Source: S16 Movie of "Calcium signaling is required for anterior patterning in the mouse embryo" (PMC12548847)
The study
The authors film calcium activity in mouse embryos from E0.5 to E5.5, and test whether it matters for the distal visceral endoderm (DVE), a cell population induced at the distal tip of the E5.5 embryo that normally migrates towards one side within the surrounding epithelium.

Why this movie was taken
To compare live DVE cells with and without thapsigargin, an inhibitor of SERCA, the pump that refills calcium stores in the endoplasmic reticulum. Two cultured E5.5 embryos are shown: top row, DMSO (solvent control); bottom row, 10 nM thapsigargin. Left: Hex-GFP (green, cytoplasmic, marks DVE cells) with membrane-tdTomato (grey, cell membranes). Right: Hex-GFP alone. No calcium reporter is shown. Lattice light-sheet imaging, one volume every 5 min for 6 h (printed clock 0 to 360 min). Scale bars 25 µm. The distal end appears to be at the bottom (judged from the frames).

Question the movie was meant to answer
How do the position, shape and cell edges of the Hex-GFP cells behave over time in each condition?

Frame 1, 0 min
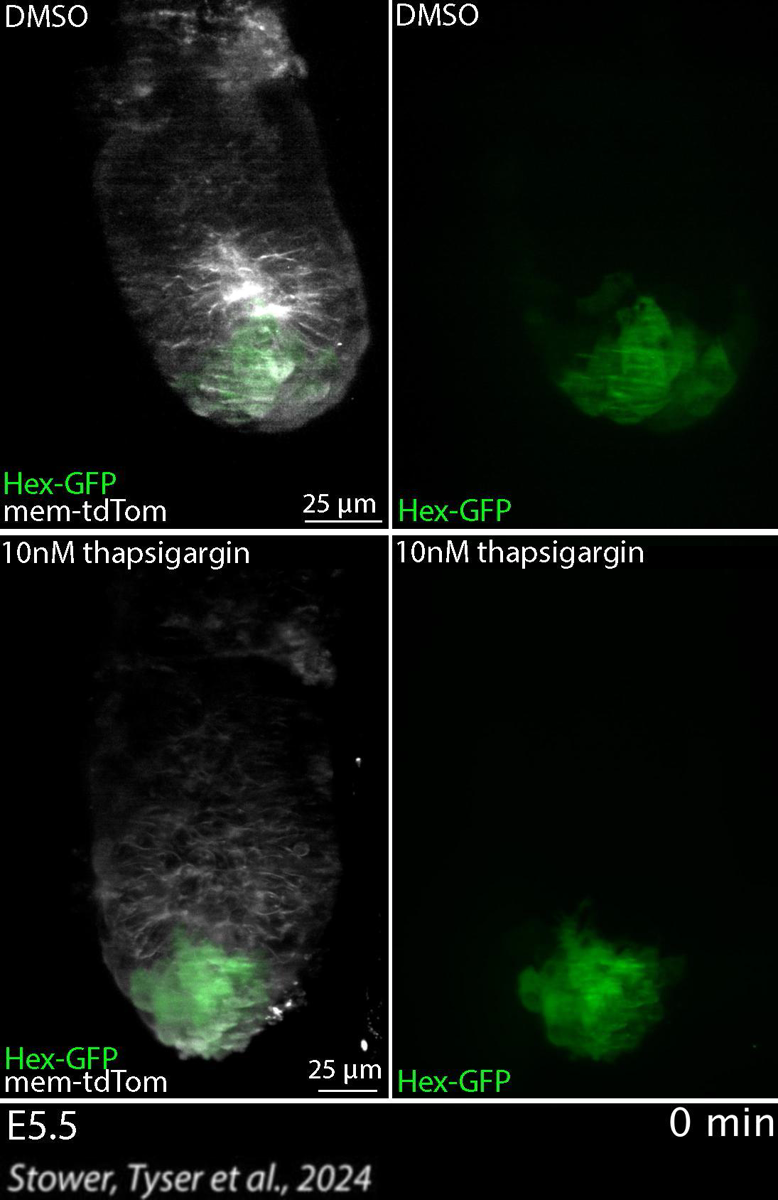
At E5.5 the mouse embryo is a cup of epiblast wrapped in a single-layered epithelium, the visceral endoderm (VE), with extraembryonic ectoderm proximally. DVE cells arise within this VE at the distal tip. In other studies they migrate proximally to one side while staying in the epithelium, sending out basal, Rac1-dependent protrusions and exchanging neighbours (PMC2914637). They express Nodal and Wnt antagonists such as Cer1, Lefty1 and Dkk1, so their final position sets the anterior side. Thapsigargin blocks SERCA, so leaking ER stores cannot refill and store-dependent calcium signals should fail. The movie can show whether migration or protrusion then changes, but not calcium itself.

Both embryos start with the Hex-GFP population at the distal tip, and neither has clearly moved up one side. Allowing for the different scale bars, the two groups are similarly wide, roughly 55–60 µm. The control group is a broad cap about 45 µm high, with a central peak reaching proximally and dimmer cells at its flanks. A separate, very faint Hex-GFP patch already lies beyond one shoulder, probably a weakly expressing VE cell. The treated group is rounder and taller, nearly 60 µm, with small pointed extensions on its proximal edge that may be early protrusions. In the control, membranes converge on a bright focus above the DVE, probably epiblast apices meeting at the forming proamniotic cavity. One frame cannot show whether either population is moving.

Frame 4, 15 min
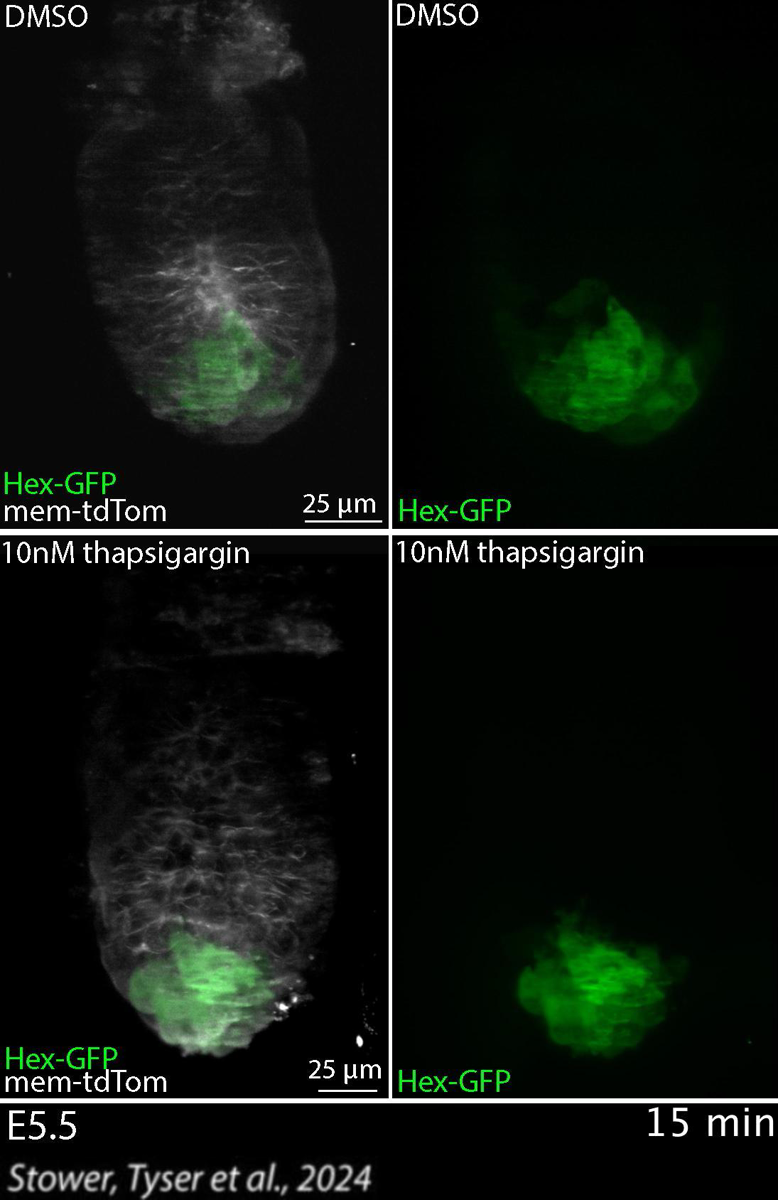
Neither DVE population has made net progress up one side in these 15 minutes, but cells on the proximal edge are already reshaping. In the control, the whole embryo shifts sideways by about 10 µm and carries the Hex-GFP cells with it, so this displacement is not migration. Relative to their neighbours, the control cells keep their arrangement, while the blunt central peak narrows to a point, with at most a few micrometres of extension. This could be a leading cell remodelling its actin-rich edge, although slight rotation of the embryo could also change the outline.

The treated cells stay at the distal tip as a compact group. Their fine proximal extensions persist and change shape slightly, so 10 nM thapsigargin has not abolished protrusions at this stage. Protrusion without advance is not yet a defect, because the control has not advanced either.

The control's membrane focus dims abruptly by 5 min, but the radiating membranes remain, so this is probably an imaging change rather than loss of epiblast organisation.

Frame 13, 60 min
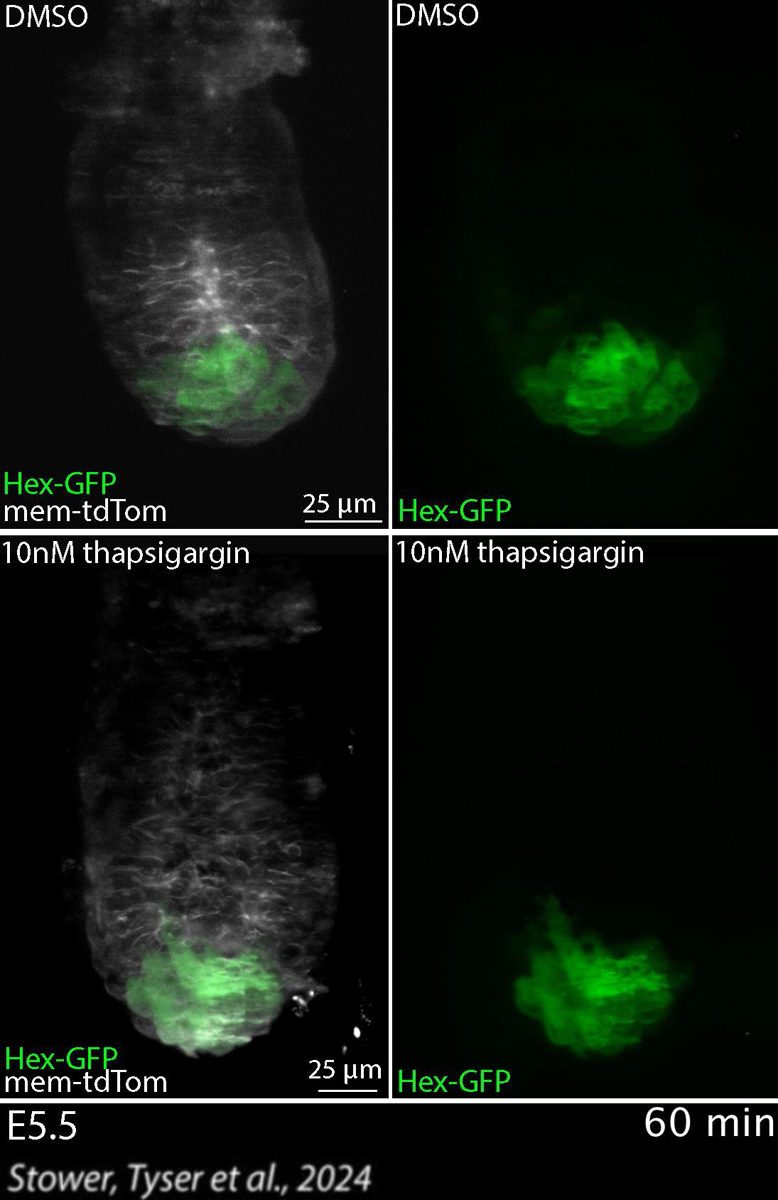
The DVE cells keep remodelling their proximal edges, but neither group has migrated up one side. In the control, the pointed peak withdraws by roughly 5–8 µm, mostly by 40 min, leaving a low, rounded cap with clearer gaps between some flank cells. A leading cell may have retracted a protrusion or shifted among its neighbours; slight embryo rotation could also contribute. This makes the earlier narrowing look like transient edge activity, not the start of sustained advance.

The treated group does the opposite at one shoulder: cells send out a narrow, irregular process that lengthens most by about 40 min, then persists. The neighbouring edge stays low and the main mass remains distal. Low-dose thapsigargin therefore still permits sizeable protrusions. If actin drives them, extension may not yet be coupled to cell-body movement, though the control has not advanced either.

The control's epiblast membranes now converge along a longer midline, possibly reflecting apical reorganisation or a changed viewing angle.

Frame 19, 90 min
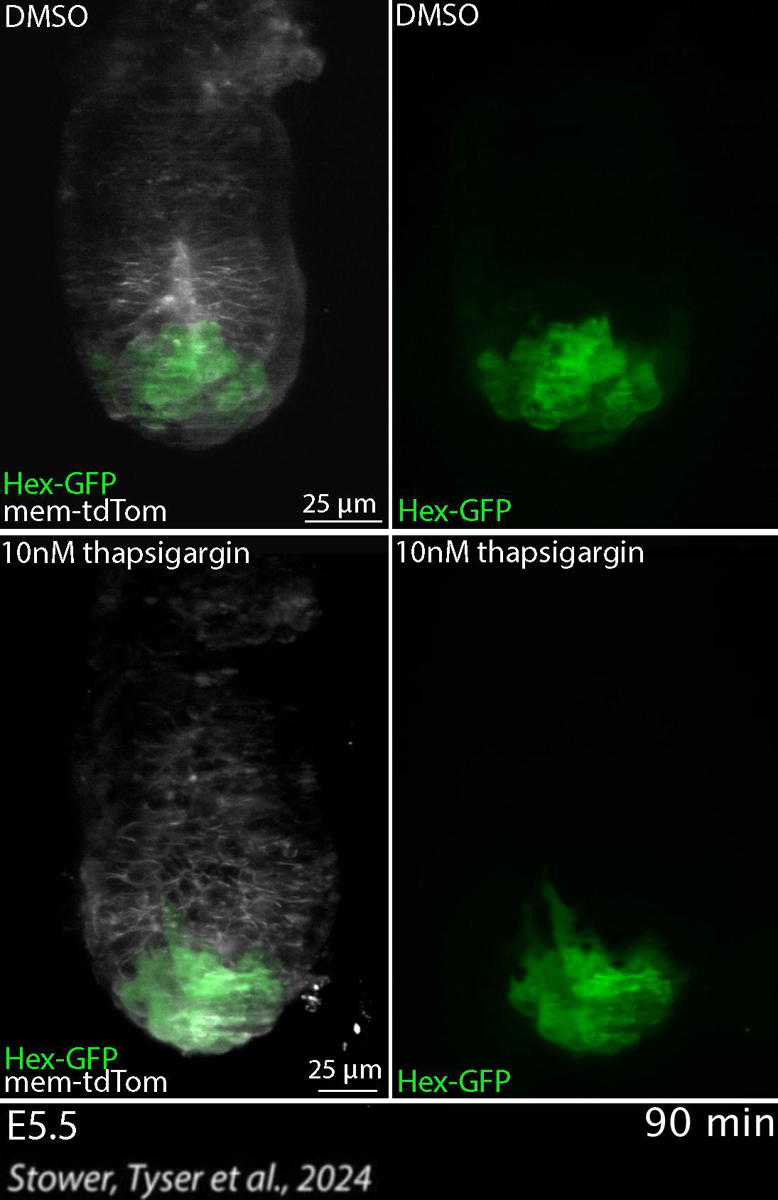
The control DVE cells may be starting to leave the distal tip, while the treated cells extend further without moving their main mass. After discounting another 10–12 µm sideways drift of the whole control embryo, both the lower and proximal edges of its Hex-GFP group lie only about 3 µm further from the tip. The cells also show clearer individual outlines, with a short point on the proximal edge by 85–90 min. Early collective movement through the VE could produce this, but so could slight rotation, so directed migration is not yet established.

In thapsigargin, the shoulder process gains up to about 10 µm, mostly by 75 min, and becomes straighter, tapering from a broad base, while the bulk stays distal. From about 65–70 min a second, dimmer and more slender process stands beside it, rising from the neighbouring shoulder cell. At least two cells are therefore probably extending protrusions in parallel toward the extraembryonic side, as wild-type leading cells do in other work (PMC2914637). Low-dose SERCA inhibition has not blocked elongation; what may be lagging is cell-body advance. Single embryos cannot attribute that to the drug.

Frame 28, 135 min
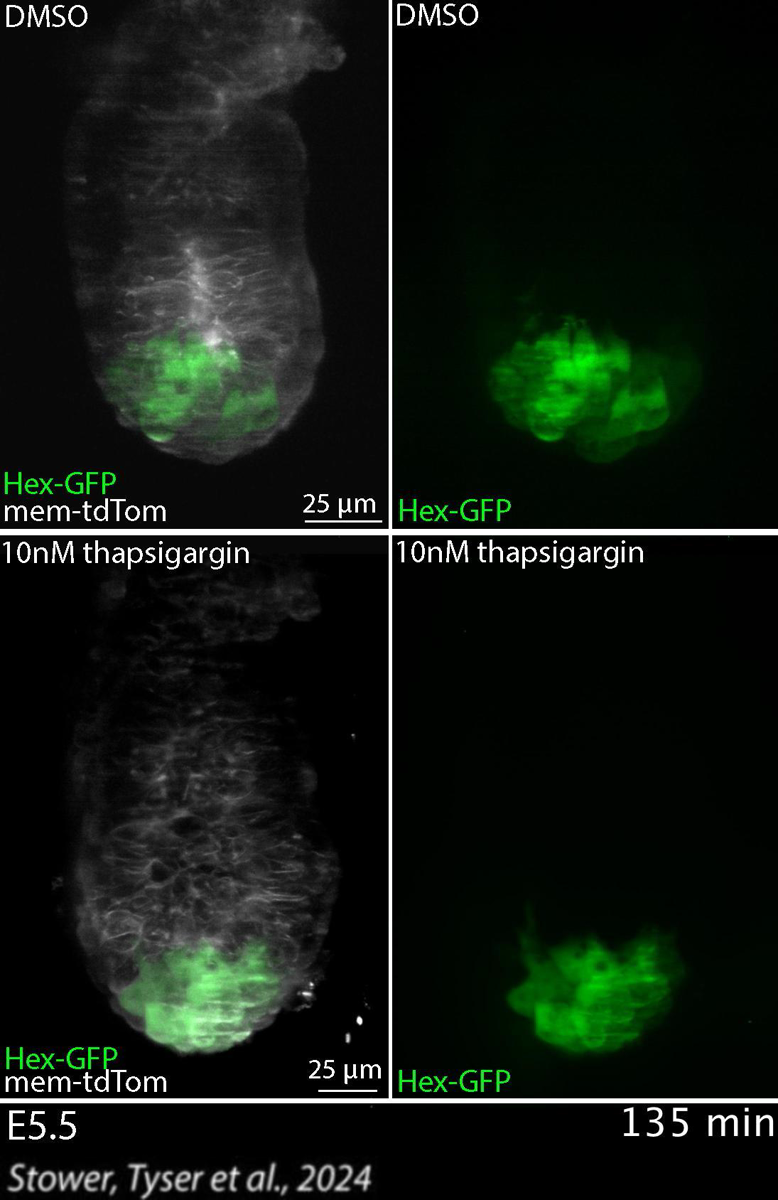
The control DVE cells begin to shift toward one flank and send out fine points, while a treated cell loses its long protrusion and its neighbour keeps a slender one. In the control, after allowing for about 5 µm of sideways drift, the centre of the Hex-GFP group moves roughly 4 µm off the midline and a cleft opens between the brighter cluster and the cells on the other side. Fine points rise from the cluster's proximal edge from about 105 min and are clearest by 125–135 min, probably leading-edge protrusions. The very faint Hex-GFP beyond that shoulder is mostly a patch present since the start, so it is not a new extension. The embryo's distal end moves about 5 µm further from its proximal end, and the gap between group and tip barely changes, which weakens my earlier suggestion that the group was leaving; rotation could still explain the sideways shift.

In thapsigargin, the broad main process thins to a neck with a hooked head at 95 min and is severed or withdrawn at its base by 100 min. The head then lies against the neighbouring slender process and breaks into specks by 110–115 min. The slender process remains as a thin strand to 135 min. The main process thus lasted about an hour before a rapid collapse. Wild-type DVE protrusions last roughly 1–2.5 h (PMC2914637), so its loss alone is not abnormal. The main mass stays put, so this extension did not lead to cell-body advance.

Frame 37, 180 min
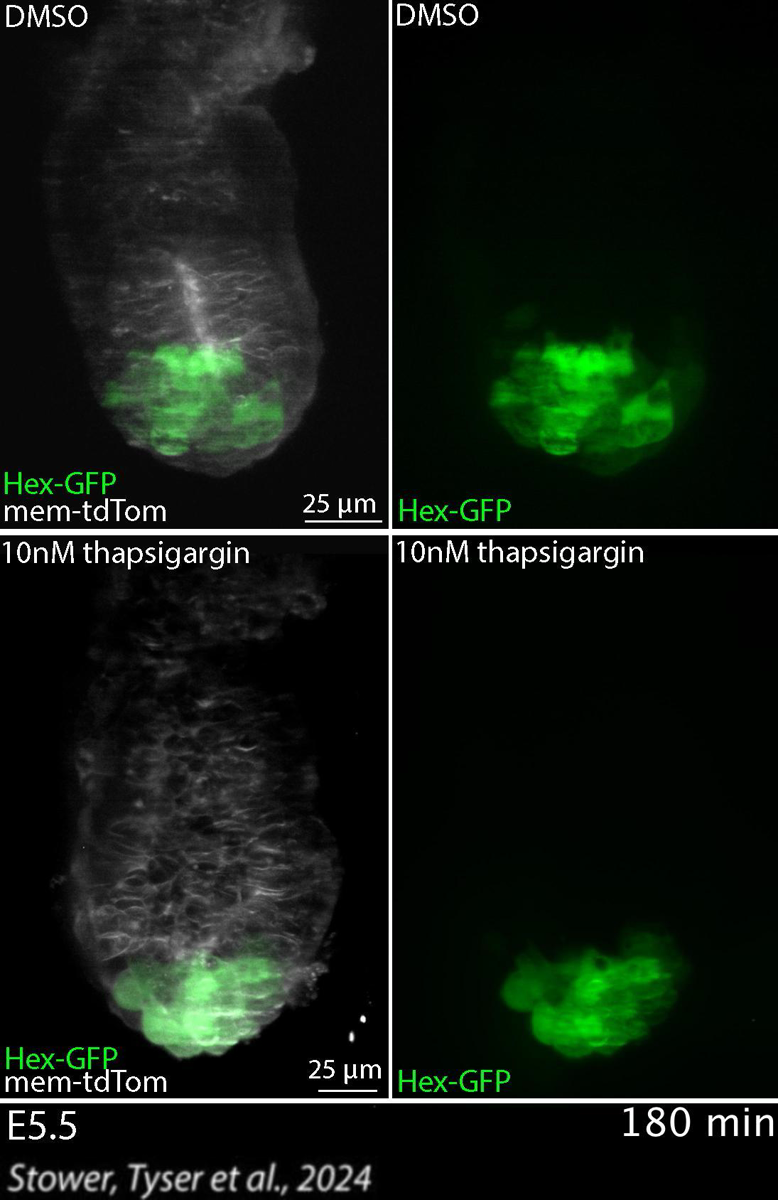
The control DVE cells keep reshaping their proximal edge without moving further up a flank, while the treated group becomes smoother and more rounded. The control embryo's distal end moves about 4 µm further from its proximal end, which stays still, so this is elongation or tilt of the embryo rather than drift. Relative to the tip, the brighter cells lower their jagged proximal edge by only a couple of micrometres, into a flatter band. The faint Hex-GFP patch beyond one shoulder stays detached, though it briefly sends out a thin extension at about 170 min. Its persistence makes a separate, weakly expressing VE cell more likely than the end of a protrusion from the cluster.

In thapsigargin, the slender strand dims at 150–155 min, stands out again by 170–175 min, then is lost within five minutes, by 180 min. Abrupt loss fits rapid retraction or breakage better than slow fading. The shoulder cell beneath it changes from angular to a rounded lobe, with a notch separating it from the main mass. Reduced edge protrusion with cortical tension could produce this, as could rounding before division, although no division is visible. A low, diffuse extension remains at the opposite shoulder. Neither group has clearly migrated proximally, so the difference so far lies mainly in cell edges and shape.

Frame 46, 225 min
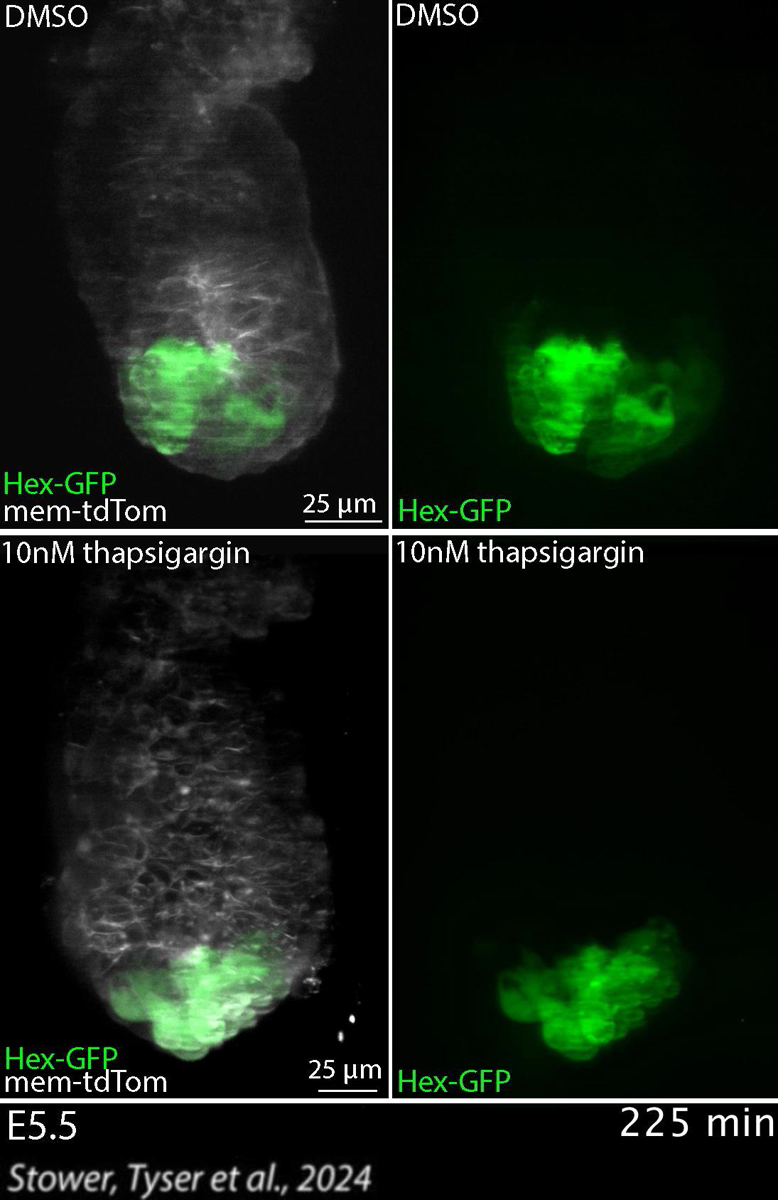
The control DVE cells draw together on one flank, while the treated group tilts, its cells rising on one side but still reaching the distal tip on the other. After discounting about 6–7 µm of sideways drift, the centre of the control group moves about 7 µm toward the flank and only 2 µm proximally. The far edge of the bright cluster withdraws and the cleft to the dimmer cells widens, mostly from 200 min. Neighbour exchange within the VE could gather the cells like this. However, the epiblast midline changes from a sharp line to a broader, splayed convergence, so rotation about the long axis could produce much of the shift. A fine process appears on the control's proximal edge at about 200–205 min and is gone by the end, suggesting brief probing.

In thapsigargin, the low shoulder extension rises by roughly 6 µm, and the distal edge of the cells below it rises by about 5 µm as well. Cells on that side have therefore shifted proximally or been carried there. The embryo's outline flattens on the same side and its tip sharpens, so a change in embryo shape or slight rotation could account for this tilt without active migration. Cell outlines bulge more distinctly. The opposite lobe persists without dividing, which makes my mitotic-rounding alternative less likely.

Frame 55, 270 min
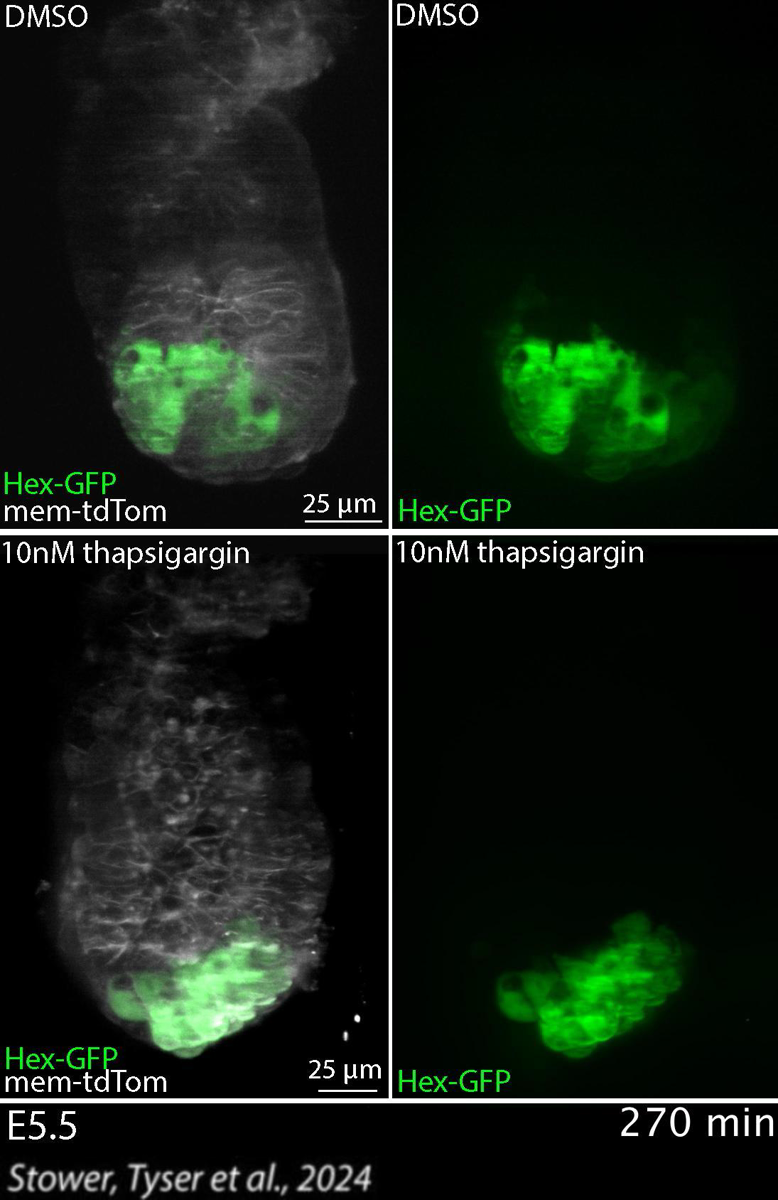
The control DVE cells change their contacts and edges within minutes while the group creeps further onto its flank. From about 240 min their proximal edge bulges into rounded lobes, flattens, then separates into angular cells with sharp notches. The centre of the group moves another 3 µm toward the flank but only about 2 µm proximally. A continuous Hex-GFP bridge now joins the bright cluster to the cells across the cleft, so neighbours have probably re-formed contacts or come to overlap in this view while the group shifts. The embryo widens by about 6 µm at this level, mostly at the opposite margin, and the epiblast convergence changes from a line to a small rosette-like meeting point, so growth, tilt or rotation may contribute. Round GFP-poor areas are probably VE vacuoles, which are numerous in this epithelium (PMC6629654), although unlabelled cells in gaps are possible.

In thapsigargin, the low shoulder extension becomes a smooth, blunt lobe rather than a fine process. The group keeps its tilt, still anchored at the distal tip. Cell outlines sharpen, and the opposite lobe persists with a rounded GFP-poor area. These edges suggest less protrusive spreading, but not a lack of shape change.

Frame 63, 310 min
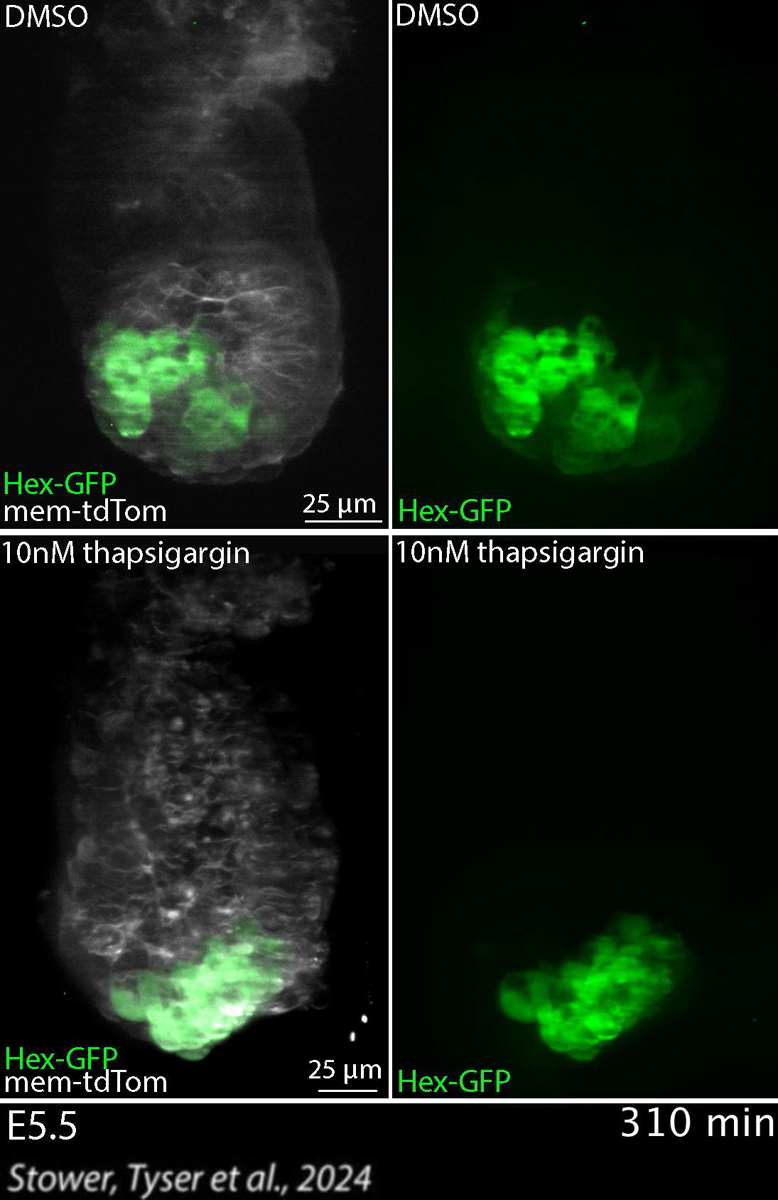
The control DVE cells now advance as a group and separate again, while the treated cells hold their place. After discounting sideways drift, the bright cluster's proximal and distal edges on the flank both rise by roughly 5 µm relative to the embryo tip, mostly after 290 min. Both edges moving together fits cell-body advance better than the earlier edge remodelling did. The embryo also widens by a further 5 µm at this level, so tilt or rotation could still contribute. The Hex-GFP bridge to the dimmer cells is lost by about 290 min, so the contact or overlap seen at 270 min was brief. Lagging cells are probably being left behind as neighbours rearrange. A rounded, thin-rimmed projection appears on the cluster's midline side by 305–310 min.

From about 275 min the control's epiblast membranes outline several dark gaps where they had converged, and by 310 min one forms a sharp slit. These may be parts of the proamniotic cavity, or cell interiors brought into view.

In thapsigargin, both shoulder lobes persist, no long process re-forms, and the tilted group stays anchored at the tip. Its overall arrangement is therefore stable over these 40 minutes.

